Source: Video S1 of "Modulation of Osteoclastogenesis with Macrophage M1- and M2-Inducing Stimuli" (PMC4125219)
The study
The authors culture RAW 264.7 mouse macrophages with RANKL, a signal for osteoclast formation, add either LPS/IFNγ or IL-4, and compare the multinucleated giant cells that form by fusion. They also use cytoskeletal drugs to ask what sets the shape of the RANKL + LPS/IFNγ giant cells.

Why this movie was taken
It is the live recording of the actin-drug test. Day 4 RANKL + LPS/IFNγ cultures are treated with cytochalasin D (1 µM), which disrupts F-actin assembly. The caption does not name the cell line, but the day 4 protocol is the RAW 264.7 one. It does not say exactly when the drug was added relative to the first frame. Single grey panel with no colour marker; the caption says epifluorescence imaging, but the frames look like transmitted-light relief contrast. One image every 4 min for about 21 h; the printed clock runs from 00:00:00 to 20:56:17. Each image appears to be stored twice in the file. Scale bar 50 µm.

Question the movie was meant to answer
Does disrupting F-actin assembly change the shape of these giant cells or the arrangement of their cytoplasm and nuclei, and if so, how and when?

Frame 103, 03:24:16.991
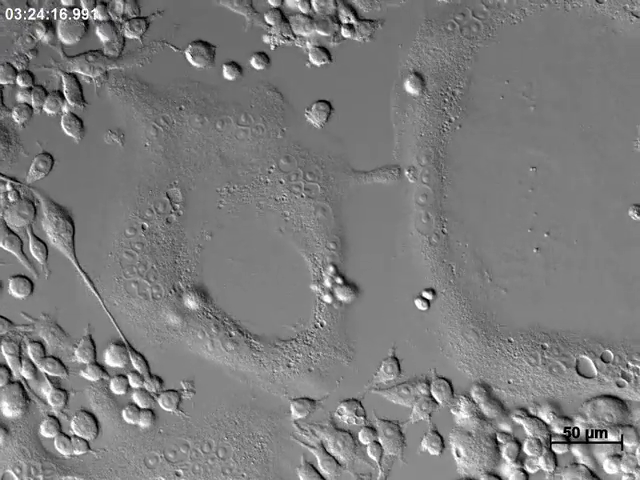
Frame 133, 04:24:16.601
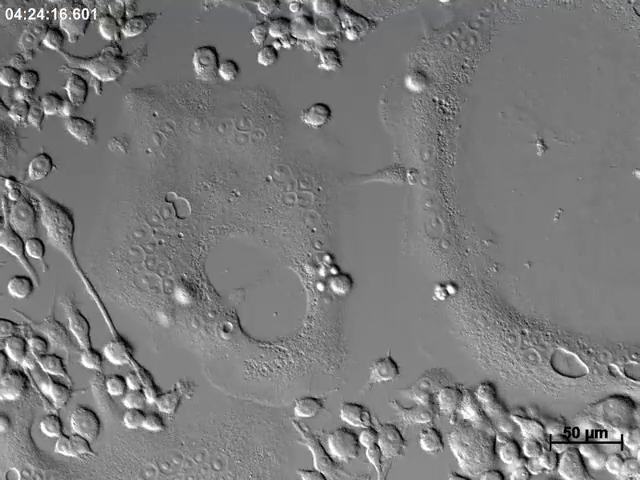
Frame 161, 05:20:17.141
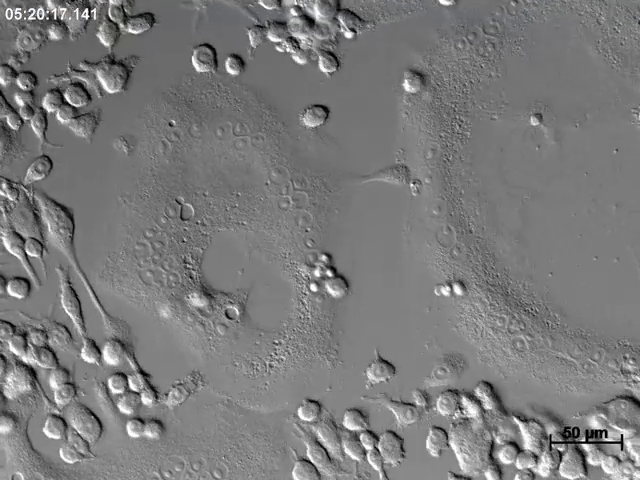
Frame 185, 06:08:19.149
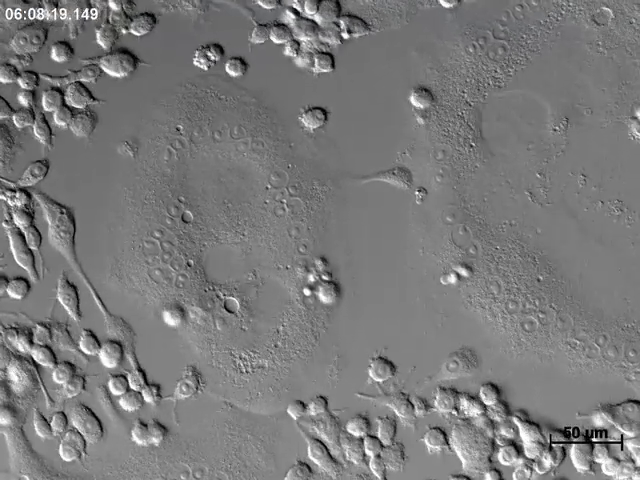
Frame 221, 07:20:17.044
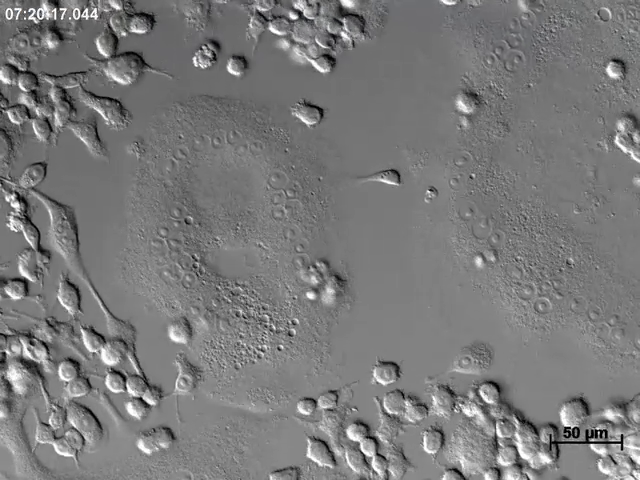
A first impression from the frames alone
Sharp-edged clearings open, merge and close reversibly inside one syncytium. Frames: a round, sharply bounded clearing forms by about 04:00. A second abuts it by 04:24, they join by about 05:28 with a beaded strand left between them, the lower one closes and reopens by 06:32, and all sharp edges are gone by about 07:48. Their floor is about as smooth as bare substrate. Known: endothelial cells form transcellular apertures that reseal by actin-driven membrane extension. Inference: a very flat macrophage syncytium may form similar apertures when its cortex is weakened. Repeated closure under an actin drug would then mean residual assembly or a different closing force. Relief contrast cannot exclude a very thin film that drains and refills.

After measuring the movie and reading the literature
Giant cell's thin centre clears and refills repeatedly
In two giant macrophages in one movie of an actin-blocking drug, the very thin middle of the cell develops round, sharp-edged, smooth windows tens of micrometres wide that later fill in again, but the movie cannot tell whether they are true holes or an extremely thin sheet of cell.

What cannot be decided comes first. The movie has no membrane or fluid marker, so it cannot show that the clearings are holes. It has no vehicle cell and no stated drug time, so it cannot show that cytochalasin D causes them.

These macrophage giant cells have a thick ring holding the nuclei and a very thin centre. In Video S1 the ring flows inward and the centre fills. Sharp-edged, smooth clearings form within that centre in 2 of 2 large cells. In the main cell I scored six sharp episodes by eye, three of them re-sharpening where a clearing had softened. The first, missed by the reader, spreads over frames 85-99 and softens by 105-119. An upper clearing opens at 121 and a lower at 125-127; the speckled strip between them breaks at 133-135, about an hour before the reader's time. The lower sharpens again at 151-155 and 191-199, the upper at 197-205. The right cell shows an arc at frames 5-17, and a ring about 50 um wide at 185-191 holding a remnant.

Two of the six episodes are backed by floor measurements. In the first, speckles fell from about 24 to 2 and returned to 22. In the third, local texture fell from 1.29 to 0.27 and rose to 1.10-1.28, with the bare gap at 0.65-0.87. Other measurements did not help: three fixed-box counts showed no fall, the bare box in a check is contaminated, and rim contrast did not follow the scoring. The smooth area declines from 7286 um2 to zero by 7.7 h with partial regrowth, so these are reversals on a net loss.

I saw none in sampled frames of the untreated and blebbistatin movies (0 of 2). With one large cell each, and a detector that failed its positive control, that is weak. The early arc also weakens a drug link.

Round rims, a breaking strip and a smooth floor suggest an opening. A dot that stays put through the first clearing and tubulin strands in a similar wiscostatin window in Figure 7 suggest a very thin sheet that drains and refills. I lean to the sheet, about 60:30. Closure by leftover actin is untested; the visible inward flow could suffice.

The paper reports inward drift and 'wave-like motions' but, in the passages read, not clearings. The nearest known kind is the endothelial macroaperture. New is only its possible wider, slower counterpart in two macrophage giant cells.

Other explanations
1. Through-hole like an endothelial macroaperture (about 30%). For: round rim, strip that breaks, remnant, smooth floor. Against: a dot persists through the first opening; far larger than published tunnels; no membrane or fluid marker.
2. Flat vacuole or blister under the cell (about 10%). For: a large vacuole collapses at frames 81-87 as the first clearing opens, another vanishes at 213-217. Against: clearings lack the double ring of those vacuoles.
3. Focus, codec or stage artefact (<3%). Against: shape, rim and timing are local, shifts under 1 px, bare-gap median texture stable at 0.65-0.87 over the same frames. Codec smoothing does limit 'as smooth as bare dish'.
4. Last remnant of a steadily shrinking centre. Partly right: the net trend is decline; does not explain speckle loss and return in episode 1 or re-sharpening in episodes 4-6.
5. Not caused by the drug: open. One arc is present at frames 5-17, drug timing is unknown, and there is one control cell per other movie. Residual actin assembly as closing force is untested.

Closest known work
Nearest: PMC5490010 (opened by keyword). Endothelial macroapertures open when actomyosin relaxes, are described as cellular dewetting, reach about 10 um radius, reseal by Arp2/3-driven membrane extensions. Same: transient round openings in a thinned cell with weakened actomyosin. Differs: endothelium, toxin or cAMP trigger, proven through-cell tunnels, active closure.
PMC10959525 (opened by keyword): tunnels up to 10-20 um diameter after RhoA inhibition, with opening-closing cycles measured. Same differences.
PMC4125219 (source, opened by keyword): inward collapse of the centre under cytochalasin D; fixed wiscostatin windows.
PMC7554939 (not opened; abstract seen): macrophage/osteoclast multinucleation. Boyer 2006 is cited in PMC10959525; not found open.
Left as new: repeated clearing and refilling tens of um wide in the thin centre of a macrophage giant cell under cytochalasin D, seen in 2 cells of one movie.

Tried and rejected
Ring-shaped matched filter to count clearings in all three movies: timed out, then mostly picked gaps between cells and missed the visible positive control; its negatives are not used. Signed rim contrast did not separate sharp from soft states. Intensity profiles could not tell film from dish. Dot tracks cannot separate dirt from dots in the sheet. Speckle counts worked only for episode 1; the other boxes were uninformative or contaminated, including the bare box. A check was a failed script. Two broad literature searches returned irrelevant papers.

